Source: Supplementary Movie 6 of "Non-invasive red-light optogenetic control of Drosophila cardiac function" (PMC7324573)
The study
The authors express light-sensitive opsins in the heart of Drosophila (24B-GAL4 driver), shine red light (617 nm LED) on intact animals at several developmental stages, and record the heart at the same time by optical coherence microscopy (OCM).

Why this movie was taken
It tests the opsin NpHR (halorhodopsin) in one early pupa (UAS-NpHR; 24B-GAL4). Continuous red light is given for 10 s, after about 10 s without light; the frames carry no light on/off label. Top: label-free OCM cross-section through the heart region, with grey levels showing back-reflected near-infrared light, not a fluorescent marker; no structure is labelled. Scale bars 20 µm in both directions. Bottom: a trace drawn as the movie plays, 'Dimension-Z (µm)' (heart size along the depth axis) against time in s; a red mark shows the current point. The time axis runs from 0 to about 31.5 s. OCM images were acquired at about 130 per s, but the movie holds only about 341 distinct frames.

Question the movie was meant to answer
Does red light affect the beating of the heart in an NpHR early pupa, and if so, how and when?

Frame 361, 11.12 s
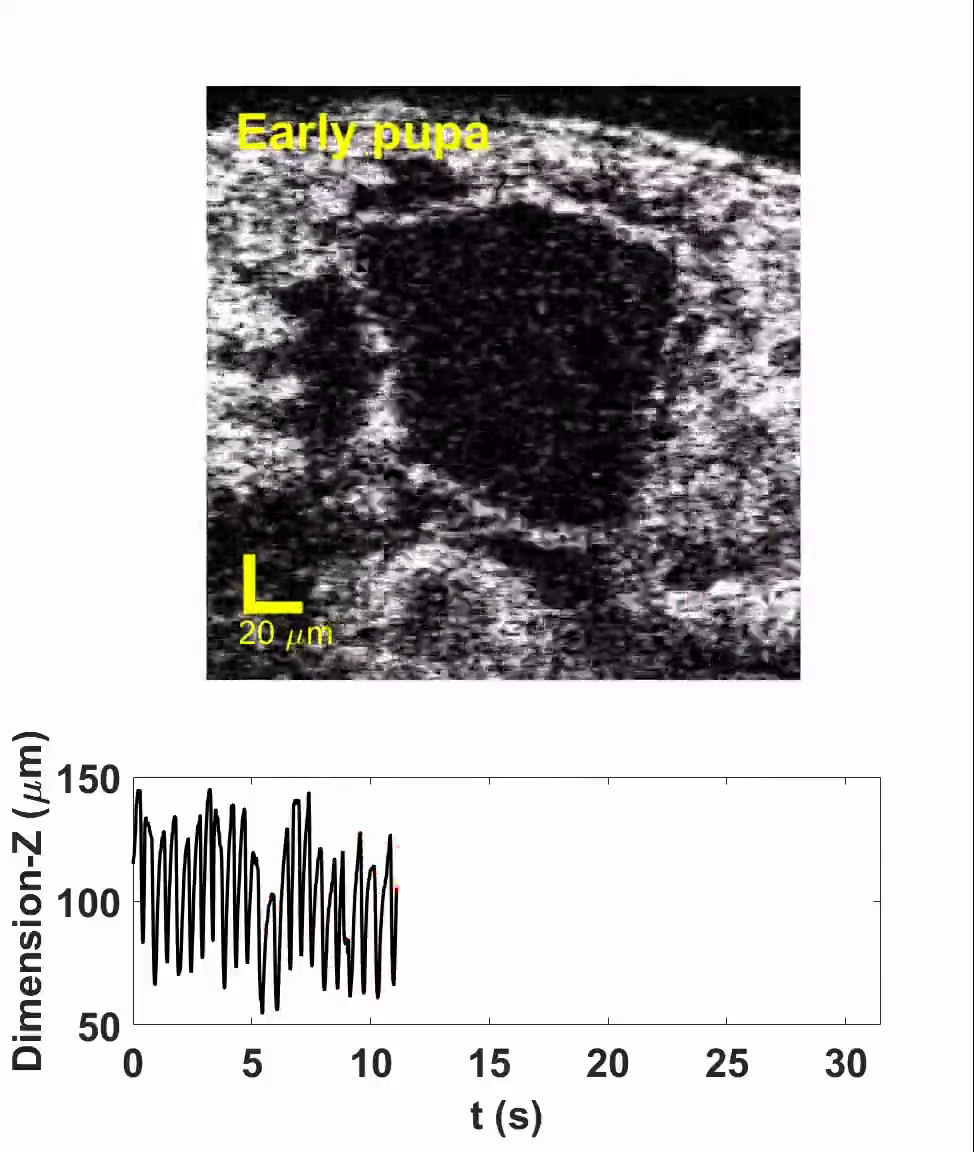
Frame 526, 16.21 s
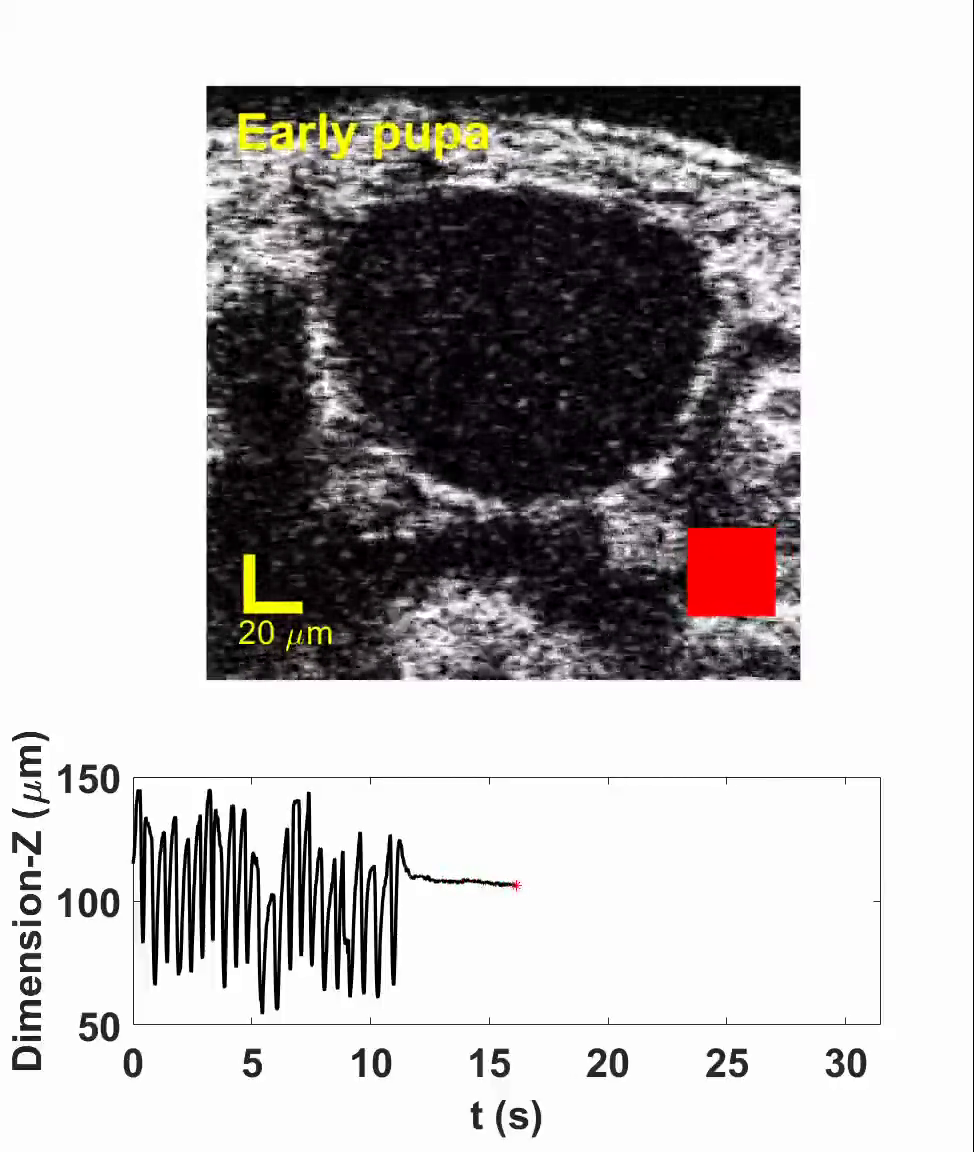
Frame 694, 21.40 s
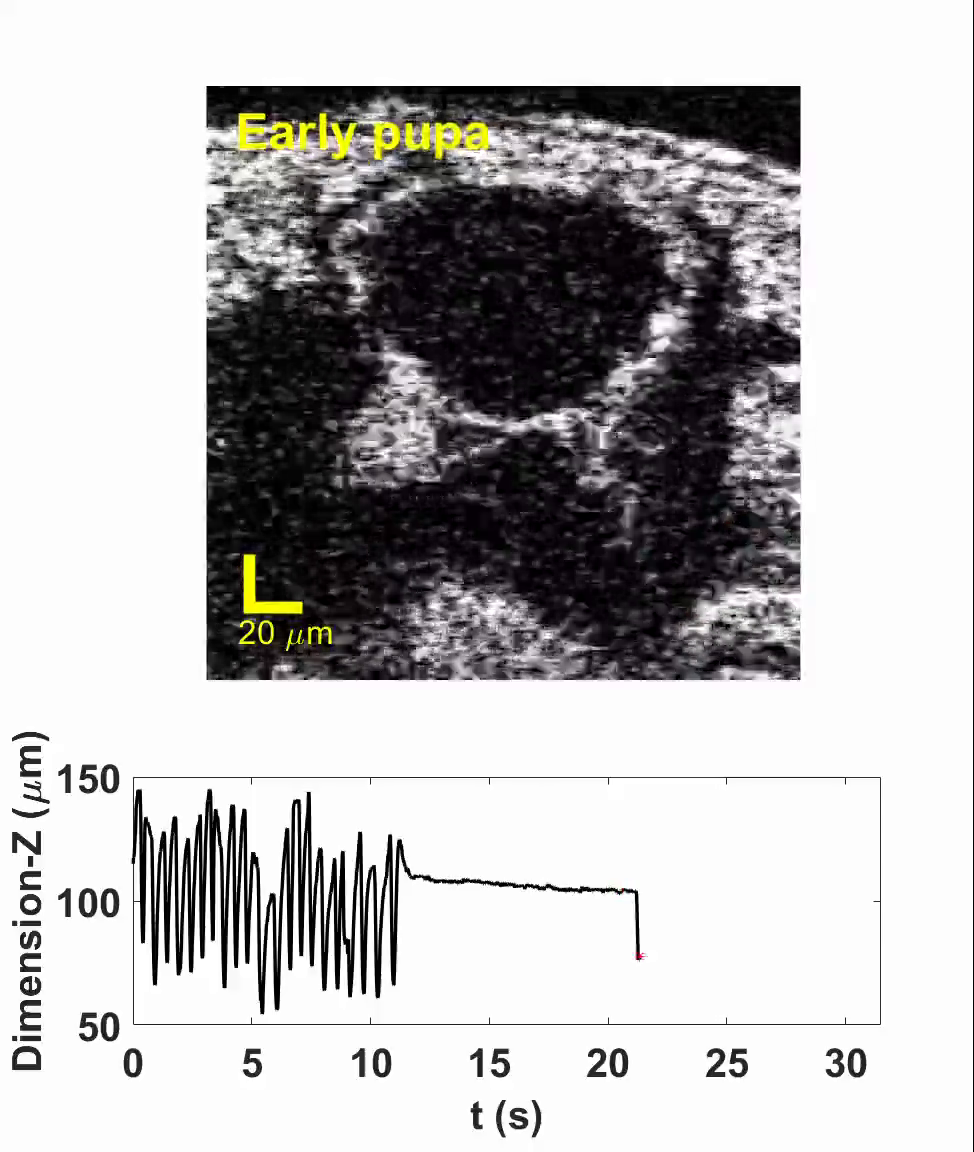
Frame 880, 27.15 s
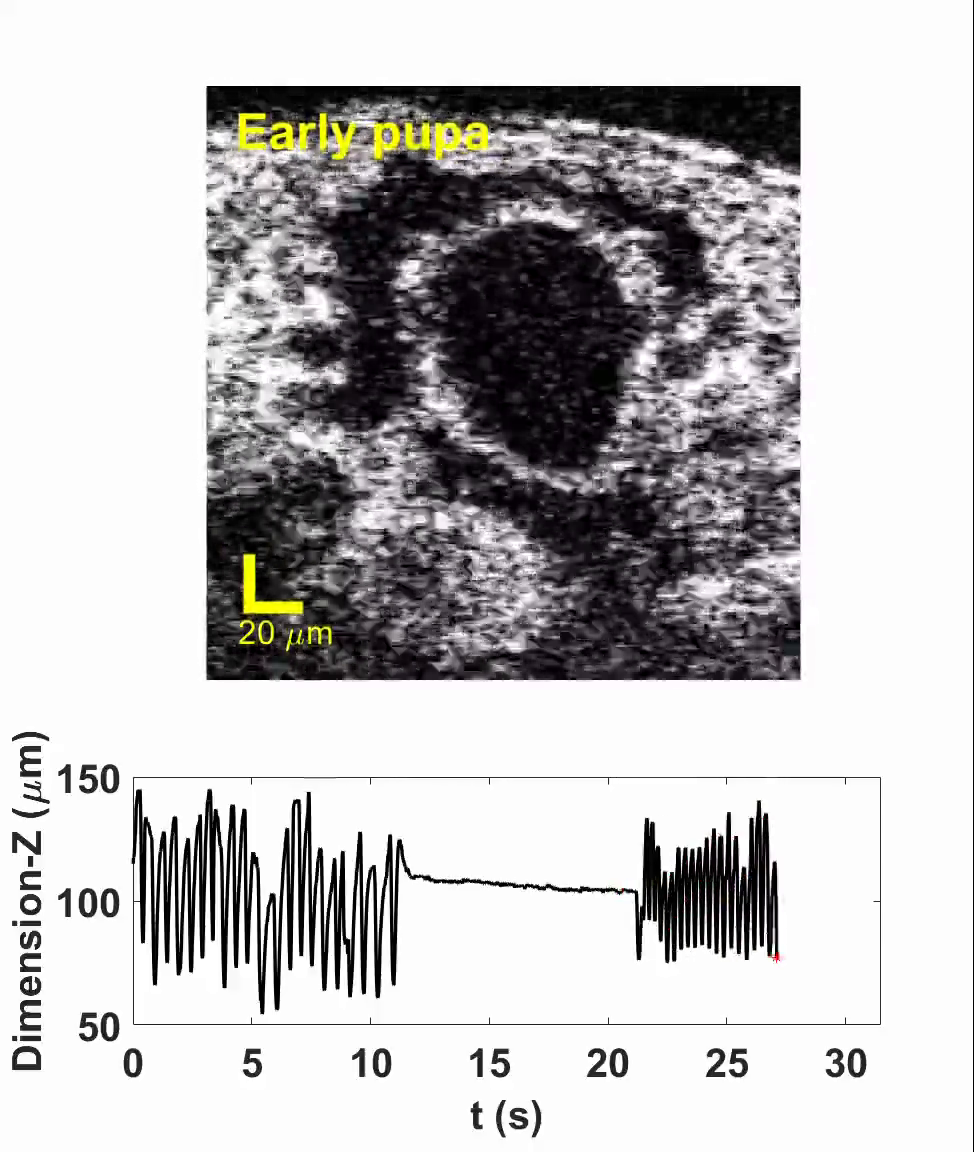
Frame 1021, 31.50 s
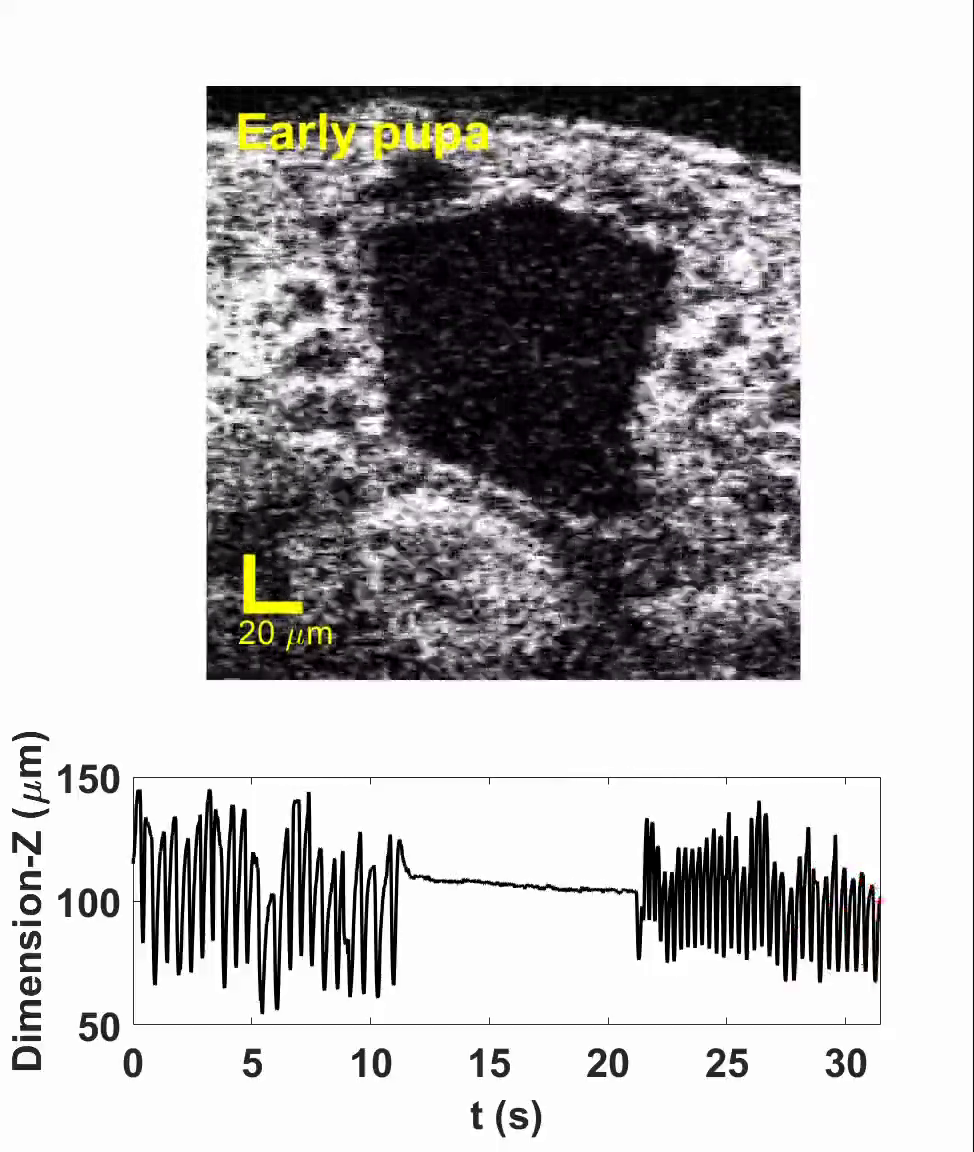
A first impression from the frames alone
Arrest is followed by beating faster than baseline, which then fades over about 10 s. Seen in the trace: about 2 beats per second before light, then about 4 per second for the first half-dozen beats after light, about 3.2 per second by 27 s and about 2.6 per second at the end. Release from a simple clamp should return the heart to its old rate, so something left by 10 s of silencing raises the rate and decays over seconds. Inference: candidates are chloride loading by the pump with a less negative chloride reversal potential, lingering hyperpolarization-activated pacemaker current, extracellular potassium, altered calcium handling, or warming. The background asks only whether light affects the beat and does not predict this overshoot.

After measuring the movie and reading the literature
Heart speeds up briefly after light-induced arrest
After ten seconds of being stopped by red light, this fly pupa's heart restarts at about twice its earlier rate and slows again over the next ten seconds, an overshoot that the authors themselves report and measure in 18 animals.

A light-driven chloride pump in the pupal heart stops it at once and lets it restart at once. Does the restarted heart keep its old pace? In this one animal it does not. Light is on from 11.16 to 21.14 s. Before it, the authors' trace shows 21 contractions, 1.9 Hz; during it, none. The first contraction follows within 0.2 s of light-off, and the next ones come at 3.9 Hz. The rate falls to 3.0 Hz by 26-28 s and 2.6 Hz in the last two seconds, so recovery is incomplete. The tissue images alone, without the trace, give the same course: about 2.0 Hz, then 3.6, 3.2, 2.9 and 2.6 Hz. Frames just after light-off show shallow contractions every quarter second.

Two of two other early-pupa movies with long arrest agree, one weakly. After 20 s the rate goes from about 1.8 to 2.5 Hz and declines. After 10 s in Movie 14 it is first slow and irregular, then 2.4-2.6 against 1.9-2.1 Hz. After 1 s nothing changes. The late pupa shows no overshoot, and the larva beats too close to the sampling limit to tell. My claim therefore covers early pupae only.

The paper has already done this. In 18 early pupae the mean peak rate was 130, 141 and 177% of rest after 5, 10 and 20 s of arrest, with recovery in 4.6, 8.2 and 10.9 s, and no overshoot after 1-2 s. The roughly 200% here (180% if the stated 2.2 Hz baseline is used) is high but inside the spread at 10 s. The Discussion describes exponential decay and compares it with recovery from exercise. Fig 4b shows the same speeding in an NpHR early pupa, about 2.2 to 3.2 Hz by my eye count, though its caption does not say so. The wild-type strip beside it shows no rise after light, about 2.6 before and 2.5 Hz after, with a slight rise during light. That speaks against warming, in one animal.

The cause is untested. Halorhodopsin in mouse cortex leaves chloride loading and a potassium surge, which makes an ionic after-effect plausible, but larval heart recordings found slight, if any, hyperpolarization in some cells. Larval work with the same stock and driver reports arrest, and the passages I read give no rate afterwards. Nothing here separates ion loading, pacemaker-current rebound, calcium handling or a whole-animal response to stopped circulation. The finding is real and already published by its authors.

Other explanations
1) Warming by the LED, about 5%: for - overshoot grows with light duration. Against - the one WT early pupa under the same 10 s light (Fig 4b) goes, by my eye count of stripe spacing, from about 2.6 Hz before to 2.7-2.8 Hz in light and 2.5 Hz after, i.e. a small rise in light but no overshoot after it. This is n = 1, 24B-GAL4/+ on normal food; power in Movie 6 is not stated. 2) Spontaneous rate variation, about 2%: for - uneven pre-light rhythm; against - timing at light-off, n = 18 averages. 3) Aliasing or display artefact, about 1%: pixels and trace agree, rate below Nyquist. 4) Section drift: seen, but cannot add beats. 5) Neural, hormonal or hypoxic response to lost circulation, about 20%: fits dependence on arrest length; not tested; the authors' exercise analogy is of this kind. 6) Light outside the heart: 24B drives opsin beyond cardiomyocytes (pericardial cells are labelled in Fig 4a); untested.

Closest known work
PMC7324573 (opened; the source): same effect, genotype and stage, with dose series in 18 flies; Movie 6 is simply another example. PMC6789470 (opened in parts): same stock 41752 and driver; larval hearts stop in yellow light and restart; parental lines do not change; passages read do not report rate after light. PMC10400552 (opened in parts): halorhodopsin in mouse cortex, post-light potassium surge and chloride loading; lead for mechanism only. PMC12369306 (listing only, not opened): post-inhibitory rebound in cortex. Nothing about the phenomenon is left as new; only its mechanism is open.

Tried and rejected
First trough count merged beats in crowded traces and stopped on Movie 15; replaced by image components and a lower-envelope count. Larval trace counts in a check (2.2-4.8 Hz after light) merge beats and are not used. A lumen segmentation run returned nothing. Second image components in the 60 s movies are drift. Movies 12 and 13 (2 s, 5 s) not opened (limit of five). No WT movie exists, so the control rests on one Fig 4b strip.

